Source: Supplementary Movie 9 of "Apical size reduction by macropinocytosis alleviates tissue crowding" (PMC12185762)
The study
The authors film the surface epithelium (epidermis) of living, anaesthetised Xenopus embryos and ask how its cells respond to mechanical crowding, whether from proliferation during development or from pressure applied from outside.

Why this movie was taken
It is part of the external compression experiments. An embryo is pressed under a coverslip in a glass-bottom imaging dish, which flattens its round parts, such as the belly, so that the compressed tissue can be imaged live. No drug treatment is stated for this movie. The embryo co-expresses Lifeact-FP (cyan, labels actin) and E-Cadherin-FP (red, labels cell-cell junctions and so outlines the cells). Confocal microscopy. Three panels show the same field: left, merge; middle, Lifeact alone; right, E-Cadherin alone. One frame every 3 min; the printed clock runs from 0 to 87 min. How soon after compression 0 min falls is not stated. There is no scale bar in the frames, and the exact embryo stage is not given.

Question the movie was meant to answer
When the epithelium is compressed from outside, do actin and the apical size and shape of the cells change, and if so when, where and in how many cells?

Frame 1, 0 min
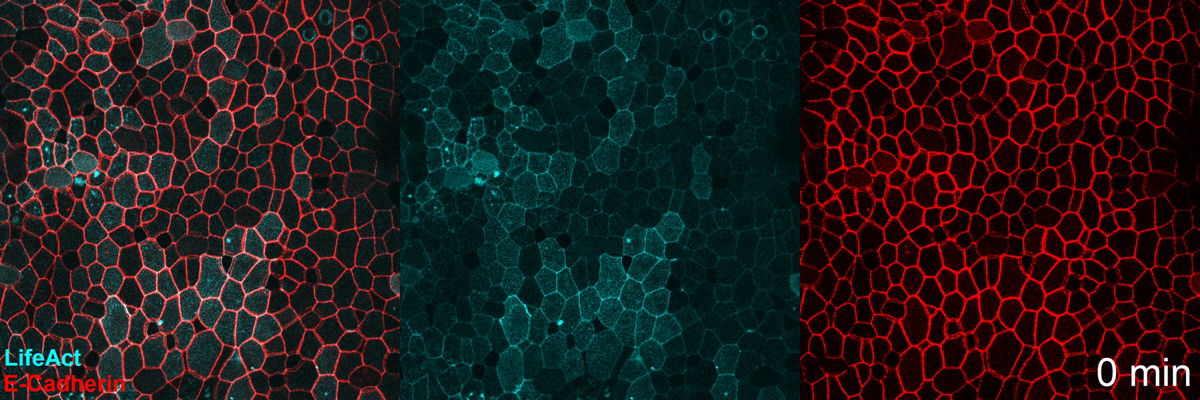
The embryo's epidermis is a continuous sheet of polarised cells held together by E-cadherin junctions. Actin lies along those junctions as a contractile belt and across each apical surface as a thin cortex. Tension in these networks, balanced against adhesion and neighbours' pull, sets each cell's apical area. In Xenopus, the surface is mostly mucus-secreting goblet cells, with ciliated, ion-transporting and small secretory cells inserted from the layer below. Pressing the embryo challenges this balance, and the movie asks whether cells answer by reorganising actin and changing apical size or shape.

At 0 min the sheet is intact: E-cadherin outlines closed, mostly polygonal cells with no gaps from torn junctions. Apical areas already vary widely, and small, Lifeact-poor cells sit between larger ones; some may be inserting cells, though no marker identifies them. Most Lifeact-positive cells show a fine apical haze and modest junctional signal. Actin is already active in places: in the weakly labelled flank three neighbouring cells each hold a hollow actin ring inside a closed outline, with a fainter one beside them, and elsewhere a few small cells hold dense patches. Several rounded cells with diffuse Lifeact may be in mitosis. Because Lifeact differs from cell to cell, probably from mosaic expression, only changes within a cell over time will report actin remodelling. The tissue is already under the coverslip and already making rings, so this is not an uncompressed baseline.

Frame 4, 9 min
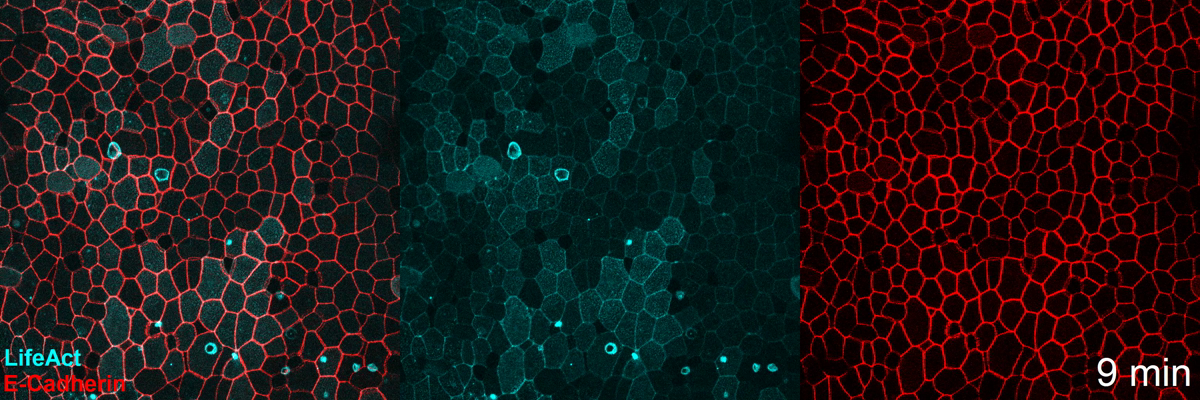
Epidermal cells are assembling transient apical actin rings that close inward. The rings of the weakly labelled neighbours close together: hollow at 0 min, they are filled foci by 3 min and faint traces by 6 min. Elsewhere a Lifeact spot within one cell at 0 min becomes a hollow ring by 3 min, a compact focus by 6 min and a smaller focus by 9 min, and other cells go from faint patches at 6 min to complete rings at 9 min. Neighbours can thus fire almost in step, while distant parts of the sheet are out of phase.

The rings are smaller than the cells around them, while the E-cadherin outlines stay closed and similar in shape. This argues against whole-cell constriction or a multicellular purse string around an extruding cell. Closure of large actin-lined membrane cups, as in macropinocytosis, fits better and could remove apical membrane under crowding, but no marker here shows membrane or fluid uptake, and actin-coated secretion remains possible.

The dense patches I placed in small cells at 0 min now look more like stages of this cycle. No consistent loss of apical area is visible yet.

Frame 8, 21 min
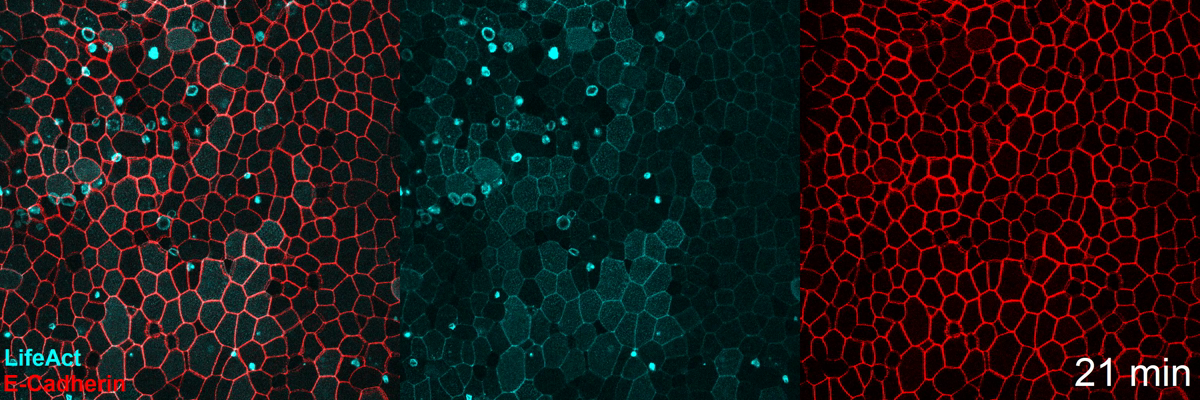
Compression-associated apical actin remodelling has spread to many more epidermal cells, most of them clustered in one region rather than evenly across the sheet. That region held two prominent rings at 9 min, but by 18 to 21 min it holds dozens of rings and foci. Staggered onsets suggest that each cell crosses its own threshold, while the clustering hints at a shared local cue, perhaps uneven pressure or a signal between neighbours.

The cycle is now clearer. Both 9 min rings condense into filled foci by 12 min, shrink by 15 min and are nearly gone by 18 min. A large cell assembles a faint patch at 15 min, a thick ring at 18 min and a solid focus at 21 min. Actin thus builds as the ring closes, then disassembles within minutes, consistent with large-cup closure and internalisation, though uptake is still not shown.

E-cadherin outlines stay closed and most apices remain within a few percent of their starting area. Early signs of size change are appearing, however: by 21 min about one cell in twenty has lost more than 15% of its apex, and a few small cells are widening. The diffuse, rounded cells persist undivided, weakening my mitosis suggestion.

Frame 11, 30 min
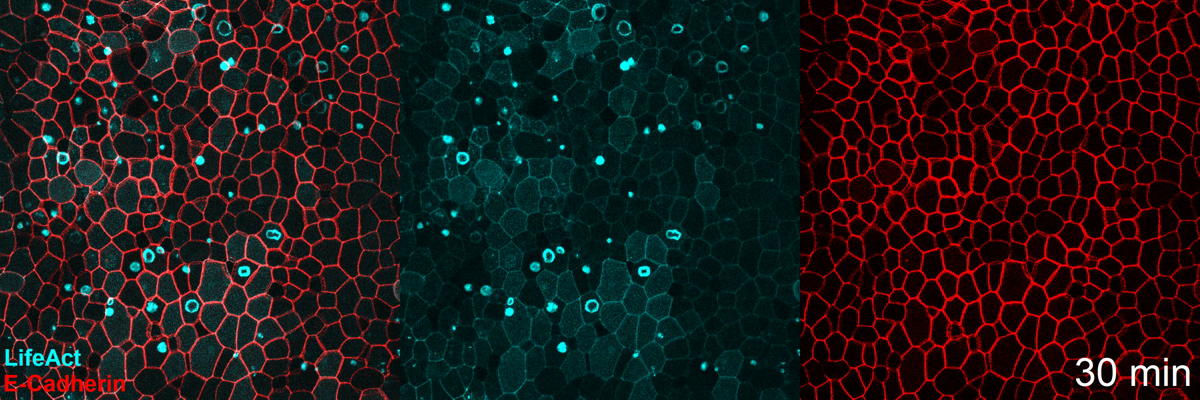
The epidermal response is shifting across the sheet: activity in the first cluster is easing while cells further out begin their cycles. Around the first cluster, a large ring and a neighbouring pair at 21 min collapse into foci or a flattened ring by 24 min and are nearly gone by 30 min, although other cells there still start rings. Meanwhile, the large cells beyond that cluster, quiet at 21 min, build faint rings at 27 min that thicken by 30 min, and rings also appear again in the Lifeact-poor cells on its other flank.

This spread makes a fixed pressure hot spot less likely as the sole cue. Load passed through junctions, a diffusible or calcium signal, or gradually settling pressure could each recruit new cells; none is measured here. Rings in weakly labelled cells show that onset does not simply follow Lifeact level.

Junctions stay closed, but apical size is now diverging with actin history. By 30 min cells that made a ring earlier in the movie have a median apex about 10% smaller than at the start, whereas cells without a ring have kept theirs. This is the loss expected if each cycle removes apical membrane, though contraction of the remaining cortex could contribute.

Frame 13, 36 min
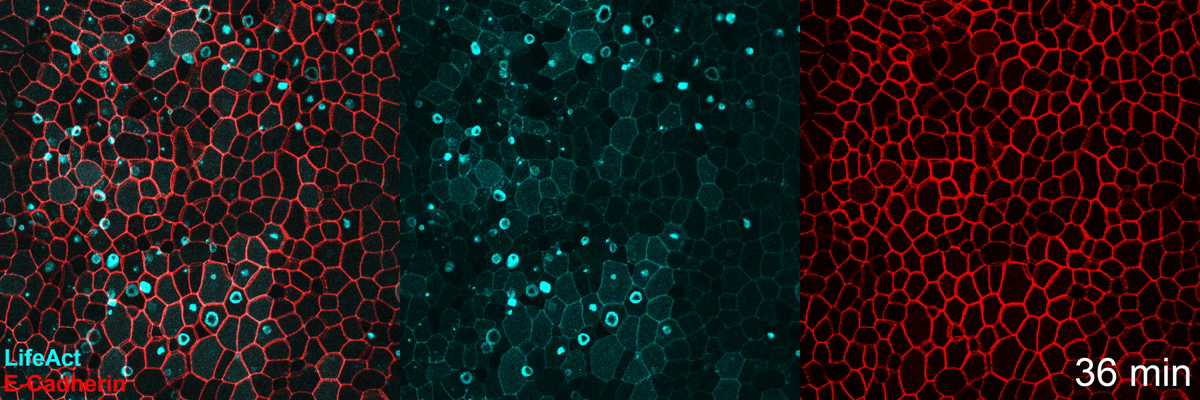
The epidermis keeps recruiting cells into the apical actin response, and activity is now scattered across most of the sheet. Several large cells that were quiet at 30 min assemble only faint actin patches at 33 min, then thick rings by 36 min. Rings already present at 30 min condense into foci by 33 min and are smaller or fading by 36 min. Late-starting cells thus run at about the same tempo as early ones, suggesting that the trigger is variable but the actin programme, once started, is stereotyped.

New rings arise right beside finishing ones: one large cell builds its ring while its neighbour's focus shrinks. This weakens my picture of a response moving outward as a front; staggered local recruitment, perhaps by load sharing or a signal between neighbours, fits better.

E-cadherin outlines remain closed, but apical area is being redistributed. Cells that have already made a ring stay about 9% below their starting area in the median, about one cell in ten has lost more than 15%, and a similar number, many of them small and without rings, have widened by more than a quarter. Shrinking apices probably leave room that neighbours take up. Cup internalisation remains the likeliest reading, but is untested here.

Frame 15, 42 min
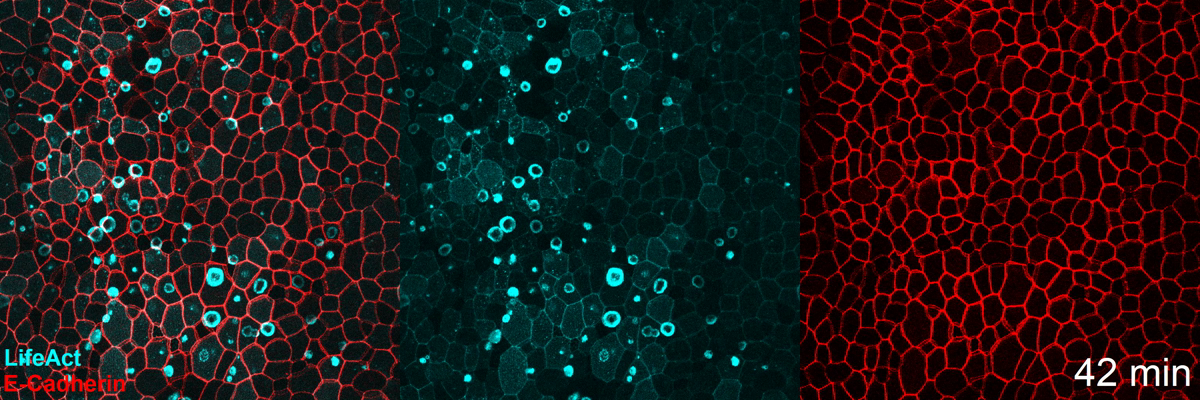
The epidermal cells are now revealing an expansion phase: actin structures grow outward across the apex before they close. In one large cell, a small Lifeact spot at 36 min becomes a dense, thick-rimmed disc by 39 min and a still wider ring with a central patch by 42 min. A nearby cell's ring also widens by 39 min, then narrows its opening by 42 min while keeping a thick rim. Meanwhile, two neighbouring rings collapse to foci by 39 min and shrink further.

This corrects my stereotyped tempo: some rings stay open for at least 6 min, and a small focus can mark a beginning as well as an end. In Hydra epidermis, apical actin rings likewise expand, constrict to a focus and engulf dextran (PMC10916863). The resemblance strengthens the macropinocytic reading, though uptake remains unshown.

New patches and rings keep appearing, and apical sizes keep diverging behind closed junctions: about 15% of cells are now more than 15% smaller than at the start, while cells that have made no ring are about 5% larger in the median. Not all narrowing follows a ring of this kind. One small Lifeact-poor cell has drawn its round apex down to a fraction of its former width by 42 min; it may be leaving the surface or simply being squeezed by its neighbours.

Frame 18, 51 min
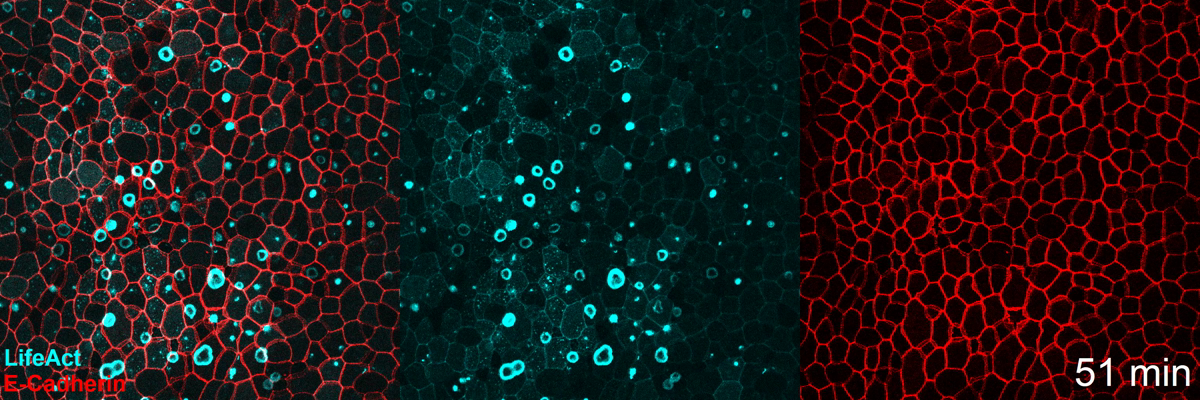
The epidermal response is at its height: at 48 min more than a quarter of the cells hold an actin ring or focus. Ring size now seems to set how long a cycle lasts. Small rings condense and fade within about 6 to 9 min, but the widest ring, already a thick disc at 39 min, remains open at 51 min with actin still inside its rim. A speckled patch in another large cell becomes a thick ring by 45 min and is still widening at 51 min. A wider cup probably needs more rim assembly and membrane before it can close.

Adjacent rings can also merge: two touching rings form a figure-eight at 45 min, one larger ring at 48 min and a tighter one at 51 min. Coalescing rims fit ruffle-built cups, though fusing actin-coated compartments could look similar.

Several Lifeact-positive cells gain scattered actin puncta, perhaps small endocytic structures or remnants of closed cups. E-cadherin still seals the sheet, but its outlines are deforming: junctions of the cell with the widest ring, and of several cells with other rings, are drawn into jagged folds by 51 min. That cell has begun to lose apical area, so large rings are no longer purely local events; they probably pull the apex inward faster than the junctions can shorten smoothly.

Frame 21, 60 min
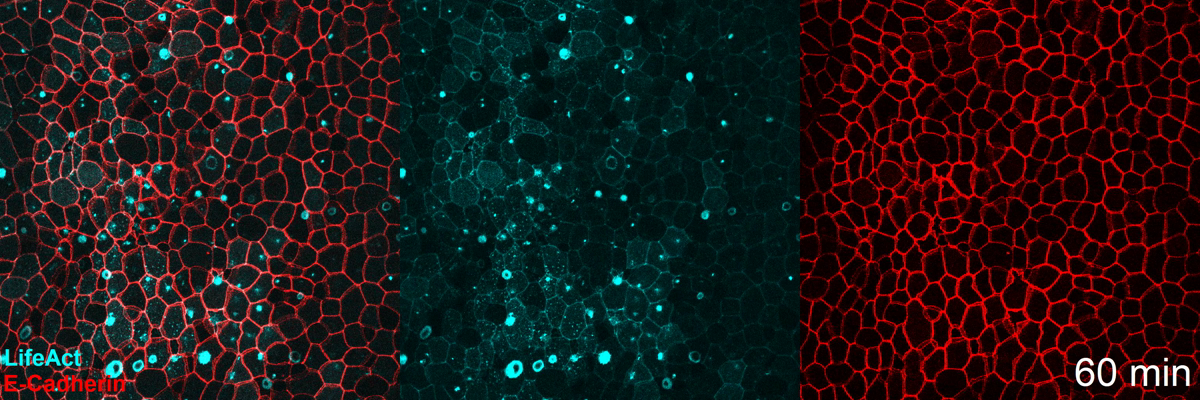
The epidermal cells are now closing actin rings faster than they start them, so the response is ebbing, though not over. The widest ring, open for over 10 min, fills completely by 54 min and has shrunk to a ragged focus by 60 min; another large ring narrows by 57 min and is solid by 60 min. For big cups, closure is thus quick compared with the open phase, refining my idea that size slows the whole cycle. A pair still joined as a figure-eight at 51 min rounds into one open ring within a single apex, a second merger.

Closure is accompanied by apical shrinkage. The cell with the widest ring is about a quarter smaller at 60 min than at the start, and its junctions are pulled into jagged folds around the closing focus, as if membrane were taken in faster than the belt could shorten. Cells without rings have meanwhile grown by about 13% in the median, so area is passing to neighbours and the sheet as a whole does not contract.

As rings disassemble, several neighbouring cells show clearer junctional actin and more apical puncta. Actin released from the rings may be returning to the cortex, or junctional tension may be rising; a small focus shift could contribute. Fresh faint rings, including one in a previously quiet polygonal cell at 60 min, show the trigger persists.

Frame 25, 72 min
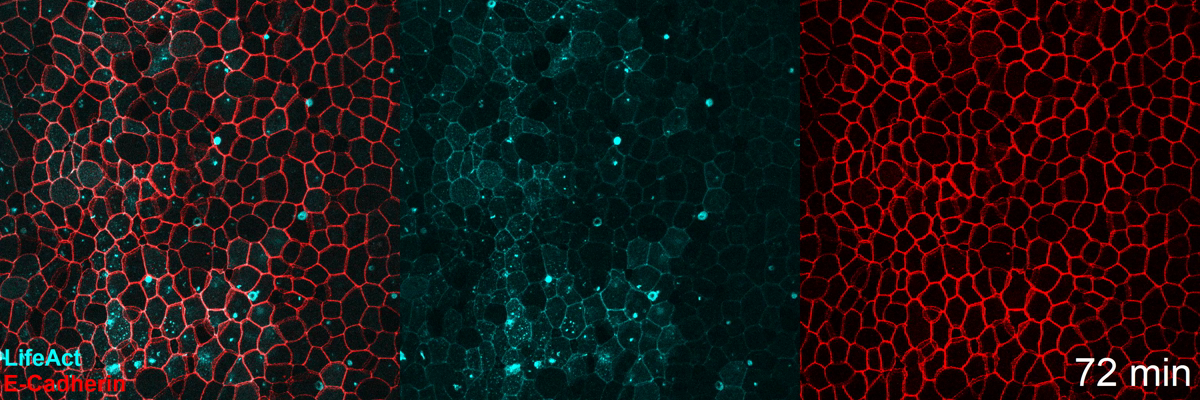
The epidermal response is now clearly subsiding: most cells have closed their actin rings and few start new ones. The large ring formed by the second merger is filled by 63 min and only a ragged remnant by 72 min. Bleaching cannot explain this, because junctional actin persists and new rings still become bright.

The programme itself has not slowed. The faint ring in the polygonal cell at 60 min is thick by 63, a two-lobed focus by 66 and a small focus that lingers at 72 min. What appears to be its neighbour repeats the sequence about one frame later, fitting local coupling, though coincidence is possible. Another ring grows beside a fading focus by 72 min, so a site can probably fire again. The trigger, perhaps membrane or junctional load, seems to be declining.

Two Lifeact-positive cells accumulate brighter apical puncta, which may be small actin-coated vesicles or cortical clusters; their link to the rings is unproven. The size changes outlast the rings: at 72 min nearly one cell in five is still more than 15% smaller than at the start and about one in six is more than a quarter larger, mostly cells that began small. Folded junctions are starting to smooth, so the closed sheet is settling into a new arrangement of apices rather than returning to its old one.

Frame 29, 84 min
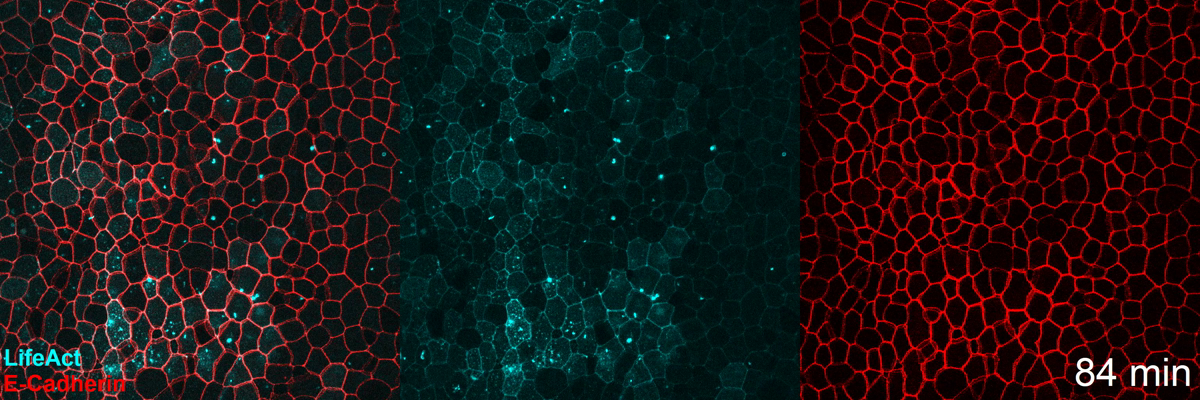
The epidermis is now close to quiescence: nearly all its actin rings have closed, and by 84 min small foci and puncta remain, with no obvious large open cups. The cells have not lost the ability to respond. A faint trace by 75 min becomes a thick ring by 78 and a focus by 84 min, while another ring appears at 78 and condenses by 84 min. The response is therefore probably ending because fewer cycles are triggered, not because actin assembly has failed.

The largest ring here stays open through 75 min, fills by 78 and is a small remnant by 84 min, again showing quick closure. A new ring rises at 78 min just beside one that is disappearing, possibly in the adjoining cell, so local coupling remains as plausible as the repeat firing I suggested.

Some foci linger for 12 min, so actin disassembly is not uniformly fast. Punctate cells stay punctate. Apical areas now hold almost steady, so area exchange slows as ring formation stops, which fits a link between the two. The exception is a few small Lifeact-poor cells, which keep narrowing without rings of their own to well under half their starting apex; they may be leaving the surface, but none is seen to be expelled. E-cadherin junctions remain closed and most folds have smoothed. Relief by membrane uptake remains untested here.

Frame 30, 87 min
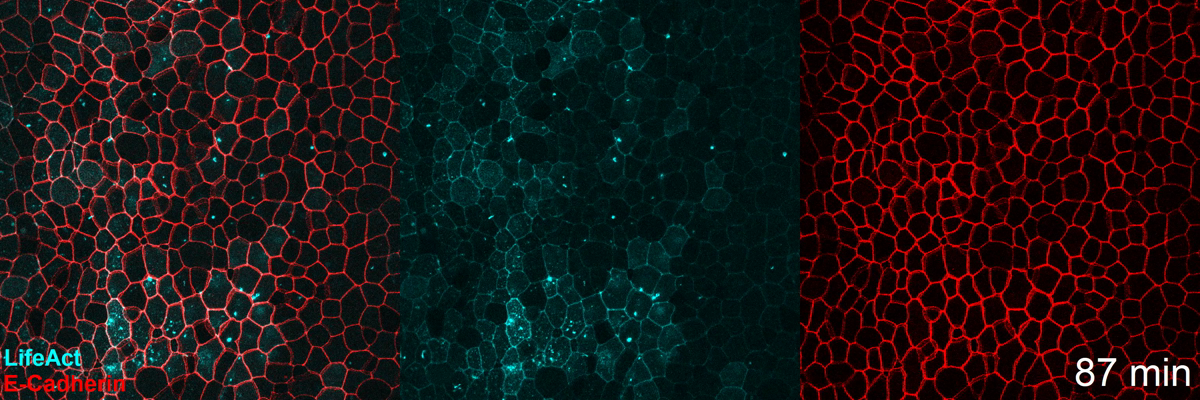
The epidermis ends the movie close to rest, with cells finishing their last actin cycles and no obvious new large rings. Several foci present at 84 min are smaller or dimmer by 87 min, as expected if actin is disassembling after closure. One cell toward the weakly labelled flank goes against this trend: its faint patch at 84 min becomes a bright, compact focus, so the machinery can still finish a cycle.

The punctate cells keep their puncta, and junctional actin persists. E-cadherin still outlines a closed sheet, and in these last minutes neighbours keep their positions and shapes. Some junctions look doubled in both frames, probably because lateral walls are tilted, as they would be where an apex has become smaller or larger than the cell body beneath it.

Over the movie, about three quarters of the compressed cells made at least one transient actin ring within their apex. Individual apices changed by about a fifth on average: about one in six ended more than 15% smaller, while most of the cells that never made a ring grew. The tracked sheet kept its total area, so apical area was exchanged between cells. No cell is clearly extruded, although a few small ones narrowed almost to a point. Macropinocytosis-like membrane uptake explains the pairing of rings with shrinkage best, but uptake itself is not labelled here.

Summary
The epidermis is a sealed sheet in which E-cadherin junctions hold cells together while junctional and cortical actin set each apex's tension and area. Under the coverslip, the cells respond with transient actin rings within their apices. At 0 min a few cells already hold rings or dense actin. By 9 min scattered rings form and close; by 18 to 21 min dozens are active, clustered in one region; from 30 min they spread across much of the sheet and peak at 45 to 48 min. A small actin seed or patch grows into a ring, closes to a focus and disassembles. Small cycles take about 6 to 9 min, whereas the widest ring stays open for over 10 min. As rings close, the apex shrinks, and junctions around some closing rings fold at 51 to 63 min and later smooth. Cells without rings widen, so area is exchanged while the sheet's total stays constant. The response ebbs after 51 min, few rings remain at 72 min, and mostly foci and puncta are left at 87 min. Junctions stay closed throughout. Macropinocytosis-like removal of apical membrane is the likeliest explanation. Fluid uptake is not labelled here, but in the same study's dextran movie of an embryo not described as compressed, similar rings close around dextran-filled vesicles.

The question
Both actin and apical size change. Actin rings form an asynchronous, reversible wave: among 251 cells followed throughout, about 27% are active at the 48 min peak and about 76% make at least one detectable ring; weak Lifeact probably hides some. Apices lose about 10% in the median around a strong ring, whereas ringless cells over similar intervals gain about 6%. Individual areas differ from their start by about 10% on average at 30 min, 15% at 42 min and 22% at 87 min, when 17% of cells are more than 15% smaller. Most strong growers began small, were Lifeact-poor and made no detectable ring, so they may be passively stretched or widening after insertion. Overall cell roundness hardly changes, apart from the transient junction folds. No cell is clearly extruded, though a few small ones narrow almost to a point. Because the tissue is already under the coverslip and making rings at 0 min, this movie alone cannot prove that compression triggers them. The dextran movie shows only a handful of rings in roughly 60 cells over a similar time, which supports a rise under load, but stage and field may differ.

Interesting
First, in the brightest Lifeact cells junctional actin falls by about a third between 0 and 51 to 54 min, then recovers slightly by 84 min; weakly labelled cells only decline, so bleaching or focus contributes. Rings may compete with junctions for actin, or tension may fall and return. Confidence is low; measure Lifeact against E-cadherin through z-stacks and use laser ablation to test tension.

Second, wide rings stay open long but close within a few frames, touching rings fuse, and the apex shrinks at closure. Closure may be a switch separate from growth, as in macropinocytic cups. I am confident of the behaviour and fairly confident of its identity; image membrane and fluid dextran under compression while inhibiting Arp2/3 or PI3K.

Third, ring onsets are clustered by region, but touching neighbours are no better matched in time than other cells of the same patch, so a regional cue such as local pressure fits better than a signal passed from cell to cell. About one cell in five fires more than once. Confidence is moderate, limited by 3 min frames; image calcium and apply local pressure to single cells.

